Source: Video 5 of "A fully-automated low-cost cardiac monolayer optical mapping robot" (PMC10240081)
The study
The authors build a robot that handles fluids, stimulates electrically and optically maps cultured heart-cell monolayers inside a 37°C incubator, and test it on neonatal rat ventricular myocytes and human stem cell-derived cardiomyocytes.

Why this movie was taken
It shows mapping examples from two culture shapes. Left and middle: round monolayers, both labelled "Fibrillation" (scale arrows 30 mm); the black box with a pulse symbol on the right probably marks the stimulation electrodes. Right: a rectangular monolayer in a PDMS (silicone) channel, 10 mm wide, labelled "5 Hz pacing", with a pulse symbol below it. The file has no caption; the cells are most likely rat myocytes loaded with the calcium dye rhod-2AM (brighter when calcium rises). Colours run from dark red to yellow and probably show normalised fluorescence, yellow being high. Recorded at 300 frames per second; playback speed is not given and no clock is printed.

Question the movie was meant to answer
How does the signal spread over time across each monolayer, and how do the round dishes and the channel compare?

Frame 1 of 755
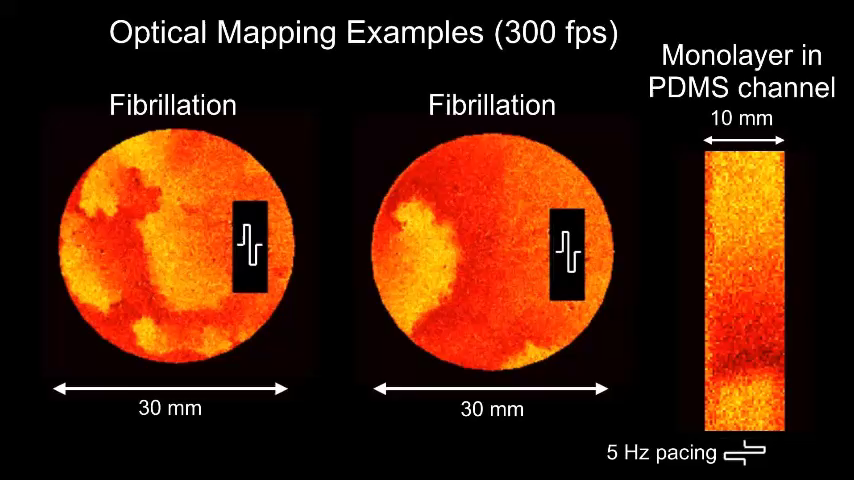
Each monolayer is a sheet of beating heart cells, probably neonatal rat ventricular myocytes, wired together by gap junctions. In such sheets an action potential opens L-type calcium channels, the sarcoplasmic reticulum releases more calcium, and current passing through the junctions excites the next cells. SERCA and the sodium-calcium exchanger then clear the calcium while the membrane recovers from refractoriness. Rhod-2 probably reports this cycle, so a sharp edge of high signal should mark a wavefront and a gradual fade the recovering tail. The experiment asks how dish geometry and rhythm shape this spread.

The left dish is fragmented: several high-calcium patches with ragged borders lie between low-calcium regions, suggesting multiple wavelets or broken fronts. The middle dish is simpler, with one large patch opposite the electrodes, a smaller one at the rim, and intermediate calcium elsewhere. Neither pattern is centred on the electrodes, which fits self-sustained activity, although re-entry cannot be shown from one frame.

In the channel, cells at the paced end hold high calcium behind a fairly straight front, facing low-calcium cells ahead. Signal then rises gradually toward the far end, probably the tail of the preceding beat. That puts successive fronts more than about 25 mm apart, implying, if every 5 Hz stimulus captures, conduction above roughly 13 cm/s.

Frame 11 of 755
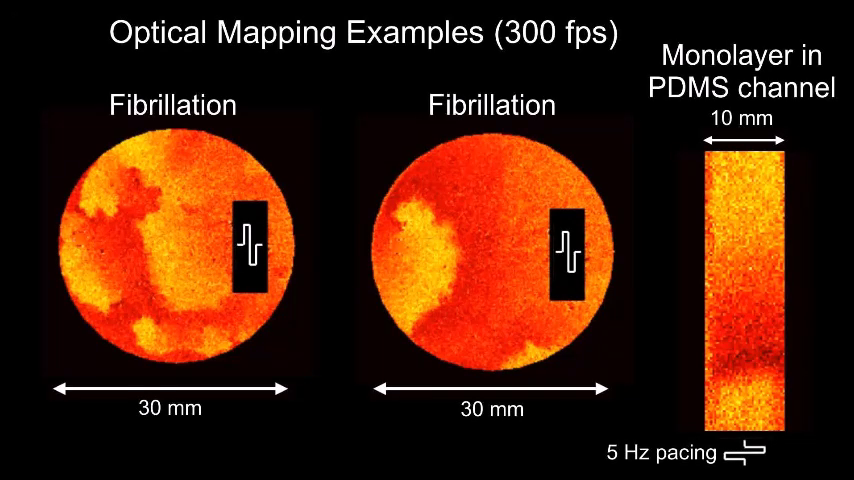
The cells show no measurable progress in their excitation cycle over these ten frames: every calcium front stays in place, and the tails behind them do not fade, in both round dishes and in the channel. This is most likely a held opening image, or very slow playback, rather than a pause in the tissue.

Living myocytes could not stay like this for long. If these were consecutive recorded frames, they would cover about 33 ms, and at the roughly 13 cm/s lower estimate the paced front should have advanced about 4 mm, nearly half the channel's width. Conduction block could stop a front, but the excited cells behind it would still clear their calcium through SERCA and the exchanger, so their signal would fall. Three separate cultures stopping at once is also implausible.

The interval therefore says nothing yet about direction of spread, re-entry or pacing capture, and the earlier reading of fronts and tails remains untested.

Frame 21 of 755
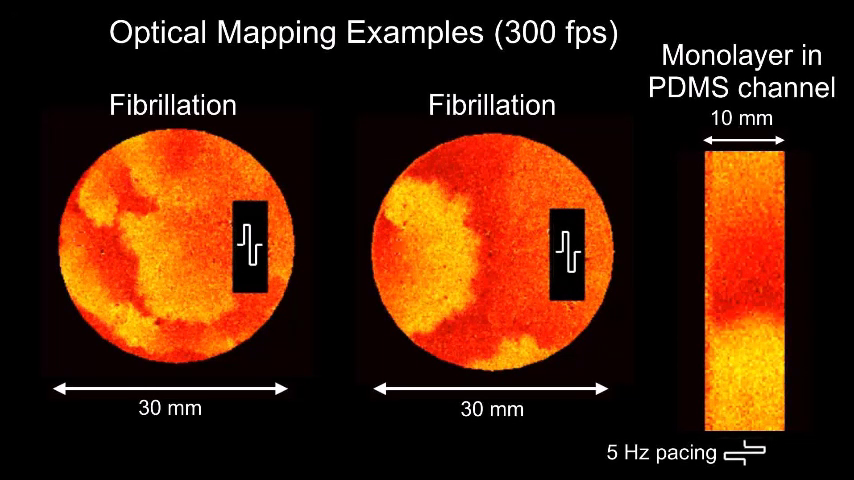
Excitation is now spreading through all three sheets, which supports the earlier reading of fronts and tails and points to a held image in the still interval. In the channel, cells from the paced end onward switch to high calcium as the front advances about 8 mm, staying nearly straight, while the far-end cells lose signal, probably as SERCA and the exchanger clear the preceding beat.

In the middle dish, the large wave pushes roughly 3 mm toward the electrodes while cells behind it near the rim begin to fade, and the smaller rim wave spreads inward. In the left dish, the central wave moves away from the electrodes, narrowing the low-calcium gap before another wave, while lower patches join.

If the panels share a playback rate, fibrillating fronts move more slowly than the paced one. They are probably entering partly refractory cells with fewer available sodium channels, although culture differences could contribute. No complete re-entrant loop is visible yet.

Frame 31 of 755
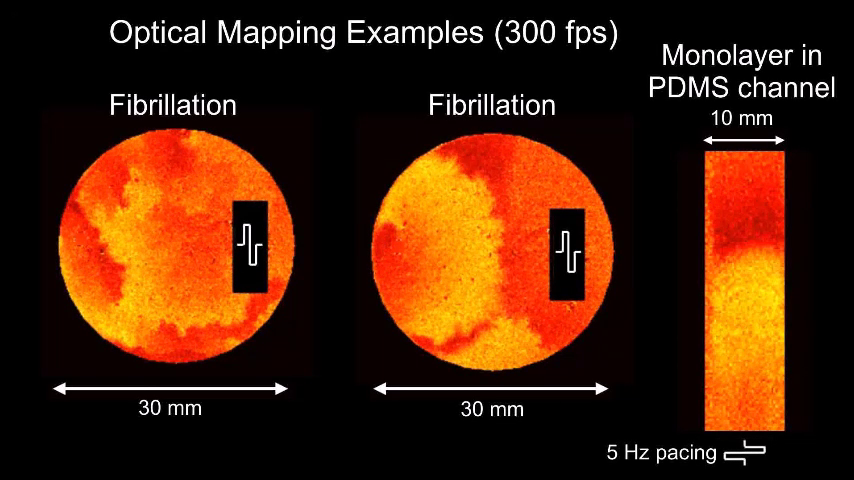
Each sheet keeps re-exciting cells that have had time to recover, and the paced and fibrillating tissue now differ clearly. In the channel, the front covers roughly another 9 mm while calcium ahead of it falls further and paced-end cells start fading, giving a well-ordered sequence of activation and recovery. The front lags slightly at one side wall, perhaps from weaker coupling there. It moves about 0.9 mm per movie frame; a speed in cm/s needs the playback rate, which is not given.

In the middle dish, the large wave advances only about 3 mm toward the electrodes, consistent with slower conduction through partly refractory cells. It nearly meets the growing rim wave. Its upper end reaches along the rim and borders low-calcium cells behind it, so it may turn back into recovered tissue, an early hint of re-entry.

In the left dish, the central wave joins the upper and lower patches. Merging fronts probably cancel because each meets refractory cells, but the still-recovering region near the rim leaves this joined wave somewhere to go.

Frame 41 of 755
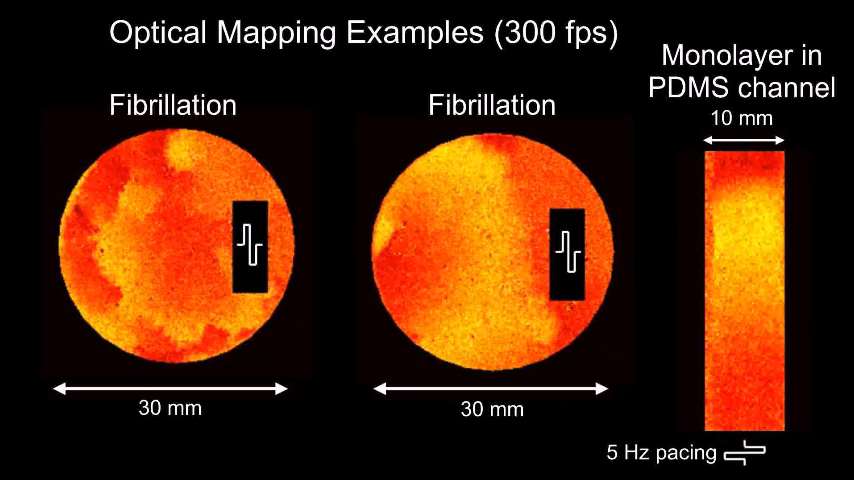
Recovery now follows activation closely, and where cells have recovered decides where each wave can go. In the channel, the front travels another 8-9 mm, a steady pace, still lagging at the same wall. Paced-end cells fall to low calcium, leaving a high-calcium band with a graded tail, so they are probably close to excitable again before the next stimulus.

In the middle dish, the large and rim waves fuse, and their shared front drifts toward the electrodes. Cells behind it fade, and excitation creeps along the rim into this recovering zone. That strengthens the hint of re-entry, although no full circuit is shown.

In the left dish, the centre recovers while a new patch grows inward from the upper rim. The neighbouring arm of the joined wave fades with little advance, probably from local block in refractory or poorly coupled cells, while other parts inch toward the rim. The patch could be a wave arriving along the edge or a local focus.

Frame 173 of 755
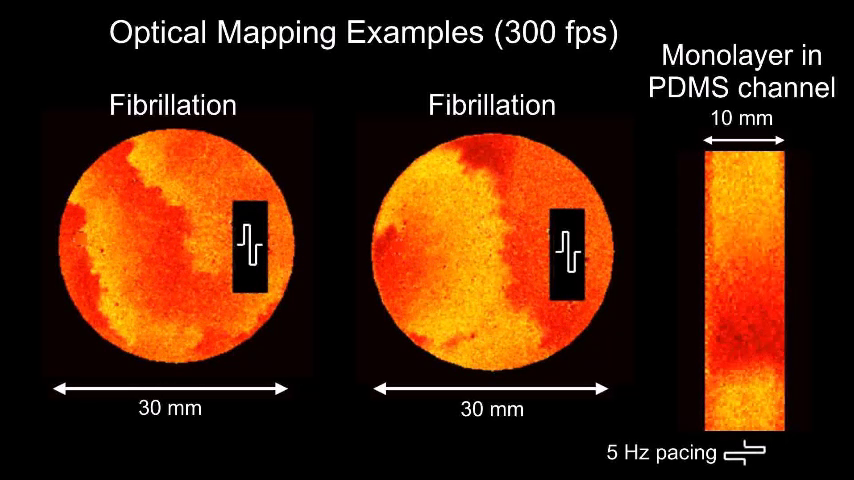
The middle dish now completes the loop hinted at earlier, so re-entry drives it. As the wave crosses toward the electrodes, its upper end runs back along the rim as a continuous excited band, turns inward through cells that have just recovered, and crosses again about 69 movie frames after the previous pass. Excitation at the rim opposite the electrodes is therefore the wave's return, and no separate focus is needed. The other end does the mirror image: it passes the lower electrode corner, turns back along the lower rim and becomes the second wave that fuses with the first. Two counter-rotating pivots near the rim form a figure of eight.

In the channel, each wave still crosses as one nearly straight front with a trailing wall, and a new one enters as the last reaches the far end, which fits one response per stimulus. The beat repeats about every 40 movie frames, so 5 Hz capture implies about 5 ms per frame and conduction near 17.5 cm/s.

In the left dish, the upper-rim wave recurs about every 53 frames, while excitation beside the electrodes recurs about every 60, an early sign of two sources. The arm that stalled before is now continuous, suggesting functional block from refractoriness rather than a fixed defect.

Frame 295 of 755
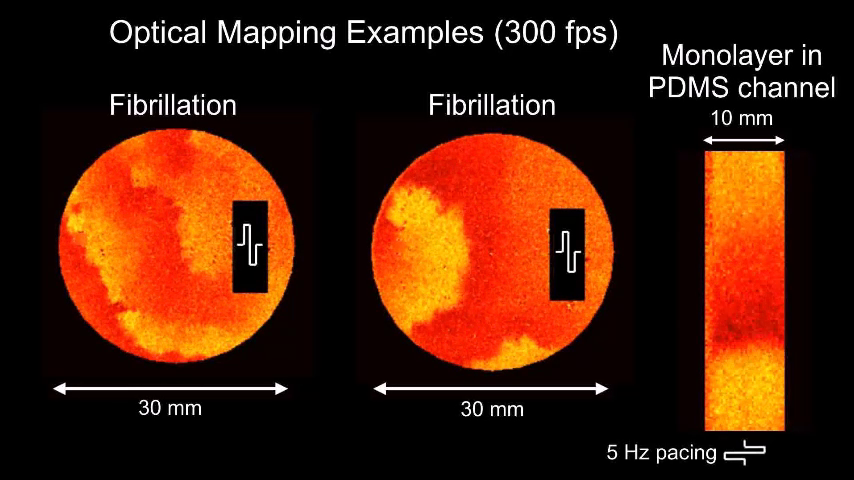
The paced sheet remains in stable one-to-one rhythm. About three beats later, its front returns to nearly the same place on schedule, crossing at roughly 17.5 cm/s.

The middle dish keeps turning round the same two rim pivots. The upper end of the preceding wave runs along the rim into the starting edge, lingers for about 20 frames, then expands from about 3 to 12 mm during one paced beat, moving at about 6 cm/s if playback is shared. The delay falls where the wave turns round a weakly signalling patch about 1.5 mm wide. A tightly curved front must supply current to many resting cells there, and the patch may be poorly coupled tissue that anchors the pivot, or simply its functional core. The lower-rim patch is again the other end of the wave turning back.

In the left dish, an upper-rim patch joined the older wave around a low-calcium pocket, which then filled. Faint excitation reappears beside the electrodes while the front is still passing below their corner, as if turning back round it, though weak signal and the marker hide part of the path. Electrode-side excitation now leads the upper-rim patch by about 10 frames, the reverse of before. The band near the opposite rim is pinched and broken, so conduction still varies between beats, probably with local recovery.

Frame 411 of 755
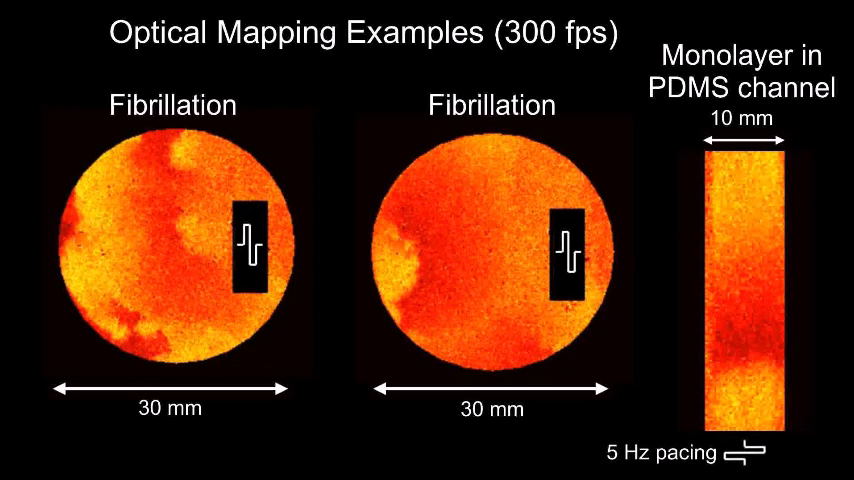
The paced sheet stays in the same one-to-one rhythm: its front returns after about 40 movie frames with the same slight tilt, and no beat drops out.

The middle dish runs slower if playback is shared. Its wave fuses with the lower-rim wave and continues, with weaker contrast, to the electrodes, while one flank passes along the lower rim to the electrode side. The upper end again runs without a break along the rim into cells that have recovered, forming a new patch. That patch reaches only about 6 mm, where the previous wave had spread 14 mm one paced beat earlier, because the re-entrant circuit takes longer than the pacing interval.

In the left dish, the wave preceding the present one breaks up near the opposite rim. One scrap survives at the lower rim, then spreads into the rested rim cells against the direction of earlier waves and meets the next broad front, which arrives from beside the electrodes at roughly 4 cm/s. Failed conduction thus leaves rested tissue that a surviving fragment can re-excite. Low-calcium islands remain at that rim. Excitation restarts at the upper rim and beside the electrodes almost together, as their two different cycles briefly come into step.

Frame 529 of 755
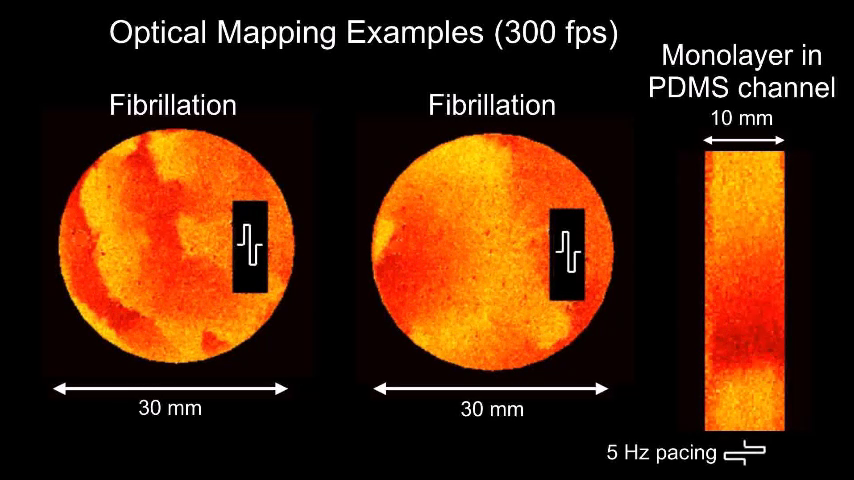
The paced and middle sheets both keep regular rhythms; only the left one varies. Every paced beat still captures: the channel's front returns on schedule, so its cells recover fully enough to repeat the sequence.

In the middle dish, the wave grows inward at about 6 cm/s, fuses with the lower-rim wave and turns up past the electrodes, while its upper end turns back along the rim. One paced beat after a patch about 8 mm deep, its successor is under 3 mm deep, because each turn of the circuit takes about 69 frames, or roughly 2.9 Hz if playback is shared. A fixed path would explain so steady a period.

In the left dish, the upper rim re-excites about 14 frames before the electrode side, so its shorter cycle is pulling ahead. Faint signal moves along the rim from the electrode side before each upper-rim patch appears, so the patch is probably a wave arriving along the edge rather than a local focus. A scrap at the lower rim spreads and joins the older front, which still crawls at about 3.5-4 cm/s and has yet to enter a low-calcium crescent at the opposite rim. Successive waves therefore overlap, probably because conduction through partly recovered cells varies.

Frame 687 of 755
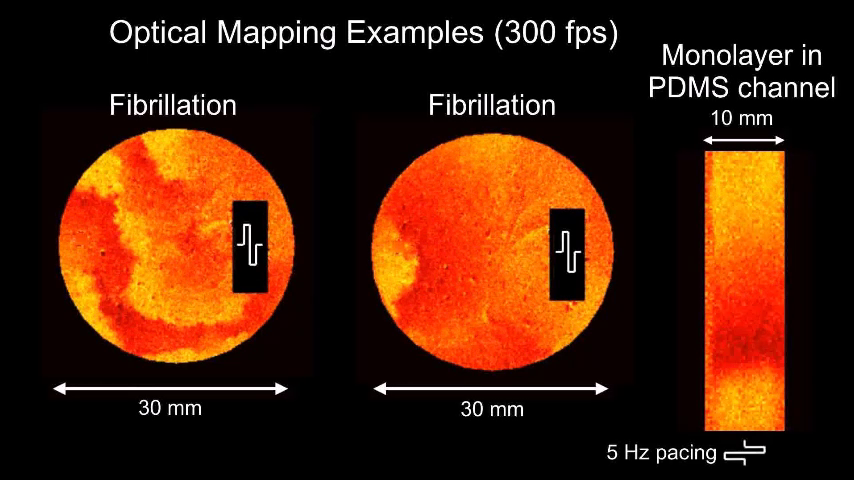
The paced sheet keeps its one-to-one rhythm, with the front returning on schedule about four beats later, slightly delayed at the same wall and still crossing at roughly 17.5 cm/s.

The middle dish repeats its figure-of-eight circuit. Its growing rim patch, fusion with the lower-rim wave and recovery recur every 69 movie frames, so it runs well below 5 Hz if playback is shared. Neither pivot has visibly moved, which suggests that both are anchored, perhaps by weakly coupled cells near the rim.

In the left dish, upper-rim and electrode-side waves merge into one long, hooked front that creeps toward the opposite rim. The upper rim then re-excites before the electrode side, although both were active together earlier. Its lead has grown from about 14 to 24 frames over three beats. So steady a drift points to two sources with different cycles, about 53 frames at the upper rim and nearer 57 beside the electrodes in this interval, more than to random differences in recovery. Low-calcium cells still separate the front from scattered rim patches.

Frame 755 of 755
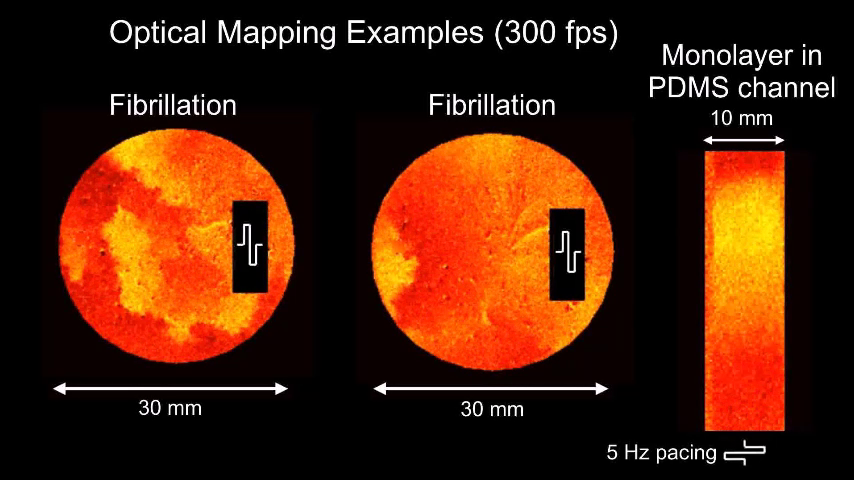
The sheets end the movie with three distinct rhythms. In the channel, cells complete the same one-to-one sequence, the front again about 40 movie frames after its last visit and near 17.5 cm/s, so recovery keeps pace with 5 Hz.

The middle dish returns almost exactly to its earlier pattern after 68 frames, as expected of a wave circulating between two fixed pivots. Its return limb creeps along the rim while the previous wave is exciting its last cells near the electrodes, turns slowly, then speeds up across the dish. This resembles a regular re-entrant tachycardia more than disordered fibrillation, despite the label.

The left dish repeats only roughly. Upper and electrode-side waves join and move toward the opposite rim, while the upper rim re-excites behind them, now about 32 frames before the electrode side. Their joined front is shorter, with a narrowed lower arm and a low-calcium gap separating it from the upper-rim wave, which fits two sources drifting out of step and uneven recovery. Geometry may help keep the paced front planar, but rhythm differs too, so the comparison cannot isolate shape.

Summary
Gap junctions link each sheet's heart cells, so excitation passes from cell to cell. The calcium signal, probably rhod-2, rises sharply at each front and falls as cells clear calcium and recover. Times assume that every 5 Hz stimulus captured, giving about 5 ms per movie frame and 3.8 s in total; the first 11 or so frames are held.

The channel carried one nearly straight wave from the paced end every 40 frames, at about 17.5 cm/s, without a dropped beat.

The middle dish was driven by stable re-entry. Its wave crossed toward the electrodes while both ends turned back along the rim, one opposite the electrodes and one below them. The two counter-rotating pivots stayed in place for the whole movie, and the circuit repeated every 69 frames (350 ms).

The left dish carried overlapping, broken waves at more than one rate: every 53 frames (270 ms) at the upper rim, about 60 (300 ms) in the centre, and fewer beats at the rim opposite the electrodes (8-10, against 12 in the centre). Waves near frames 37, 163 and 352 died partway along that rim.

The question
Largely answered for spread. The channel carries planar waves in one direction (frames 31, 173, 529, 755). The middle dish shows complete figure-of-eight re-entry (frames 31 to 105, then every cycle). The left dish carries several irregular fronts with changing gaps (173, 529, 755). If playback is shared, left-dish fronts travel at about 3.5-6 cm/s and the middle dish's at about 4-8.

The effect of shape is not answered, because rhythm, pacing and possibly culture quality differ too. The culture surface can also matter: rat monolayers re-entered more often on glass than on PDMS [PMC4452796], and the surfaces here are not stated.

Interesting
1. The dish labelled fibrillation in the middle is regular re-entry. High confidence for the circuit, seen in every cycle; moderate for anchoring. The pivot opposite the electrodes sits on a weakly signalling patch, which could be poorly coupled tissue or just the functional core. Test: map voltage there at higher magnification, stain connexin-43, then cut or re-seed the patch.

2. In the left dish, the upper rim gains steadily on the electrode side, passing from about 28 frames behind to 32 ahead between frames 191 and 751. That suggests two separate sources, with block at the far rim where their waves cannot all conduct. The electrode-side source probably turns round the electrode corner, and the upper-rim wave probably arrives along the edge. Moderate confidence, since signal near the electrodes is weak. Test: longer voltage maps with the electrodes lifted.

3. The round dishes conduct about three to four times slower than the channel although their cycles are longer, so partial refractoriness alone is unlikely. Poor coupling, low excitability or curved fronts may contribute; in rat monolayers, myofibroblasts slow conduction and rotation and add wavelets [PMC3564921]. Moderate confidence, given the playback assumption. Test: pace both shapes from matched cultures at 3 and 5 Hz and count fibroblasts.

